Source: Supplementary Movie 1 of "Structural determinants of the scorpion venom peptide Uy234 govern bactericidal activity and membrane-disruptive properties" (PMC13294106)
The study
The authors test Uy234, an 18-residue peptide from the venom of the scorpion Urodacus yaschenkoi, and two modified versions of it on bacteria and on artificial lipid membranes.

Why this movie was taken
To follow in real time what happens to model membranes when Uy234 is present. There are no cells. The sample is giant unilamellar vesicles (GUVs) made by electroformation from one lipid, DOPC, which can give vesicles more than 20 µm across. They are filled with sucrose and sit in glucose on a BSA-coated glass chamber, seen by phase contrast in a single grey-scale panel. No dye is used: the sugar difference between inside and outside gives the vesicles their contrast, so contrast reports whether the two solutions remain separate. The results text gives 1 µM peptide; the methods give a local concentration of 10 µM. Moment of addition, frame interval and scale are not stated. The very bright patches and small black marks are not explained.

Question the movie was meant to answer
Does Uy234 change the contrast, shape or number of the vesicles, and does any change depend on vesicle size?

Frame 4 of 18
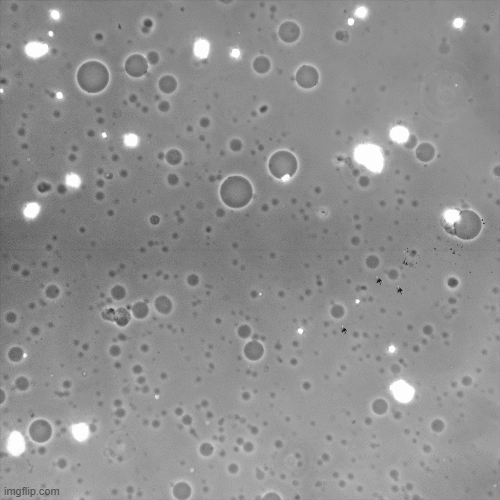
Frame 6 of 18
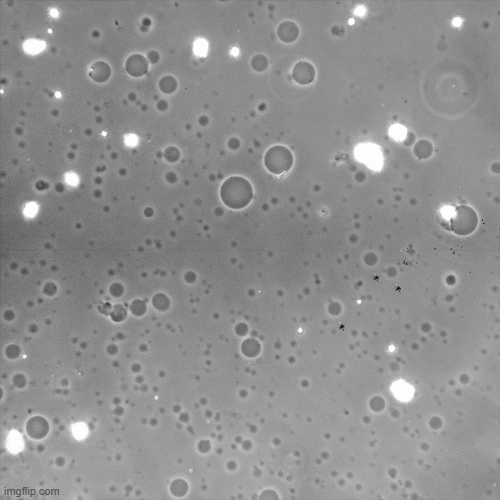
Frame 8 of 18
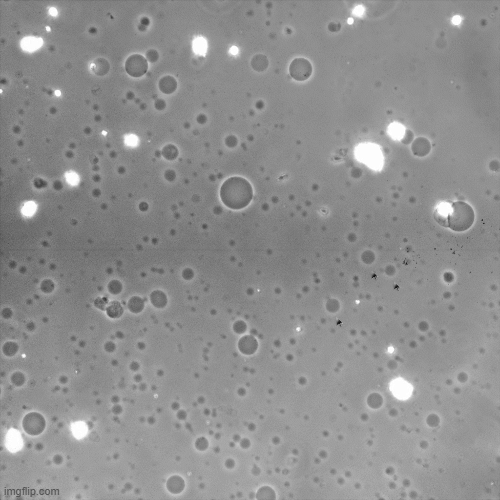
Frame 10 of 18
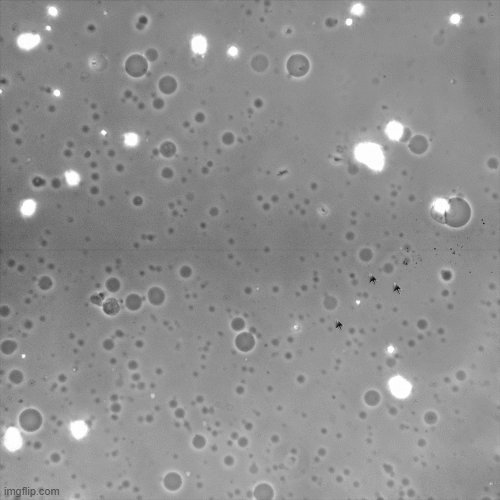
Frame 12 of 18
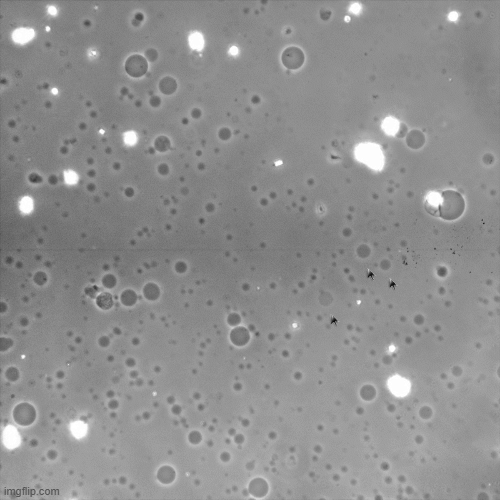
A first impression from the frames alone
Membranes of one lipid fail by two routes: large vesicles disappear abruptly with sucrose still inside, while medium vesicles fade at constant diameter. Seen: the central vesicle (by frame 8) and the largest one (by frame 10) keep full size and dark interiors until the recorded step in which they vanish. The three arrow-marked vesicles pale over several steps and survive as faint rings of almost unchanged width. Known: fading at constant size means the sugars exchange through openings that leave the shell whole, whereas sudden loss needs a hole that fails to close. Inference: the same membrane defects may have different outcomes depending on membrane area, tension or peptide load. The background predicts neither the coexistence nor the lack of prior leakage in the largest vesicle.

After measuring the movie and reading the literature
Bursting and leaking vesicles: already reported
Under the scorpion peptide a few artificial vesicles vanish between recorded images while about a dozen of 54 slowly lose their sugar contrast; the authors already report both in this movie, and the pixels show that the outcomes mix and overlap in size.

Missing first: there is no buffer control for this field, the frame interval is unknown, and tension and peptide dose were not measured. What follows is about one field of 54 tracked vesicles (14 distinct images).

Both behaviours are real. Three of 54 vesicles vanish with no earlier contrast loss. The central one (radius 16 px) holds edge slope near 31 until frame 8 and is absent in frame 10; one of radius about 14 leaves a strand; one of only 10.5 leaves a speck. Ten of 54, after removing tracking errors, pale in place, including all three black-arrowed ones. Brightness is steady and neighbours stay sharp, so focus does not explain this.

The clean division fails. The upper-left vesicle, as large as the central one and white-arrowed by the authors, shrinks in one recorded step to about 28% of its volume, keeps contrast, then fades to a speck. Another fades first and then vanishes.

Size matters in this field, but not as a rule. Abrupt bursts, total or partial, hit 3 of 4 vesicles of radius 13 or more against 1 of 50 smaller ones (p=0.0006). Against the next size class it is 3 of 4 to 1 of 6 (p=0.19), and a large vesicle of radius 14.5 survives. Fading among small vesicles also depends on position: 8 of 15 on the right against 5 of 31 on the left (p=0.014), a cut chosen after looking, which leaves uneven peptide as an alternative.

In Video_2 a pipette-held vesicle shrinks and disappears while its inside stays dark; with inactive Uy234-A it stays. That is one vesicle each and says nothing on size. Floating away is unlikely where residue remains, but cannot be fully excluded for the central vesicle.

The best account, inferred, is one process with defects of variable lifetime: small lasting openings leak sugar, a hole that stays open bursts the vesicle, one that closes late leaves a smaller leaky shell.

The paper already says that larger vesicles lyse (white arrows) and the smallest only leak (black arrows) in this movie; Figure 6 shows the contrast assay for other lipids. Nearest outside work, PMC8188222, documents total burst, partial burst and resealing with later contrast loss after electric pulses; melittin gives shrinkage with bright particles (PMC3705284). What is left is two single-vesicle sequences. I score it low.

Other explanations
1. Floated away intact. For: no residue from the central vesicle, and defocused rings occur elsewhere. Against: residue at two losses, partial burst caught in frame 6, no clear defocused ring at the central site in stretched frames 10-12; sucrose-filled vesicles sink. About 0.1 for the central vesicle, 0.05 for the others.
2. Fading is defocus. Against: neighbours keep or gain slope (R 11.5 at 23-28) while faders fall. Under 0.05.
3. Position or uneven peptide, not size, sets fading. For: below R 9.6, 8 of 15 right of x=260 lose contrast against 5 of 31 left (p=0.014); 7 of 14 against 3 of 29 after removing two errors and one doubtful case (p=0.007); rho with x -0.34, p=0.02; Methods give a local concentration. Against: cut chosen after seeing the data, one field, side of addition unknown; within R 4.5-6 alone p=0.32 and within R 6-9.6 p=0.045. About 0.45 as a contributor.
4. Attached debris triggers rupture. For: strand on the right-of-centre vesicle before loss. Against: R 14.5 vesicle touching an aggregate survives. About 0.2.
5. Loss without peptide (handling, light, osmosis). Against: the single Uy234-A vesicle stays. No control for this field; about 0.2.

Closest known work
PMC13294106 (source, opened): same movie, same claim; lacks counts, sequences and exceptions.
Nearest other: PMC8188222 (opened at passages): sucrose/glucose giant vesicles under phase contrast show total burst, partial burst to a smaller vesicle, resealing followed by contrast loss, or full resealing. Same spectrum; differs in trigger (electric pulse or detergent), and bursting under pulses there was seen only in charged membranes, whereas these are neutral DOPC.
PMC3705284 (opened at passages): melittin 'phased shrinkage' with bright surface particles, or fading and disappearance. Resembles the upper-left vesicle; differs in peptide, dose and dark-field imaging.
PMC5082891 (opened at passages): nystatin cell-vesicles rupture slowly and reseal smaller, or rupture fast and fragment. Differs in system and osmotic swelling.
PMC9280716 (opened at passages): single-vesicle leakage events, not separating rupture from slow leakage.
PMC12464136 (abstract only): nystatin rupture times.
Left as new: two single-vesicle sequences for Uy234 on DOPC.

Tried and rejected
Interior darkness as a sugar readout: rejected for large vesicles. First tracks of the largest and some other vesicles slipped off target and were redone from hand-set positions; slipped values are not used. The automatic tracker loses the upper-left vesicle at its first move (slope 1 from frame 6, and a check counts it as lost), so its partial burst rests on hand-set positions. Of 17 vesicles flagged by the tracker, #3 (aggregate) and #8 (frame edge) are errors and #15 is doubtful. Slope dips in frame 16 accompany a larger drift step and recover. Pipette-vesicle circle fits scatter by several pixels; only the frame 22-24 change is used. In my first draft I understated the size trend; the added test shows it is significant for bursts in this field.

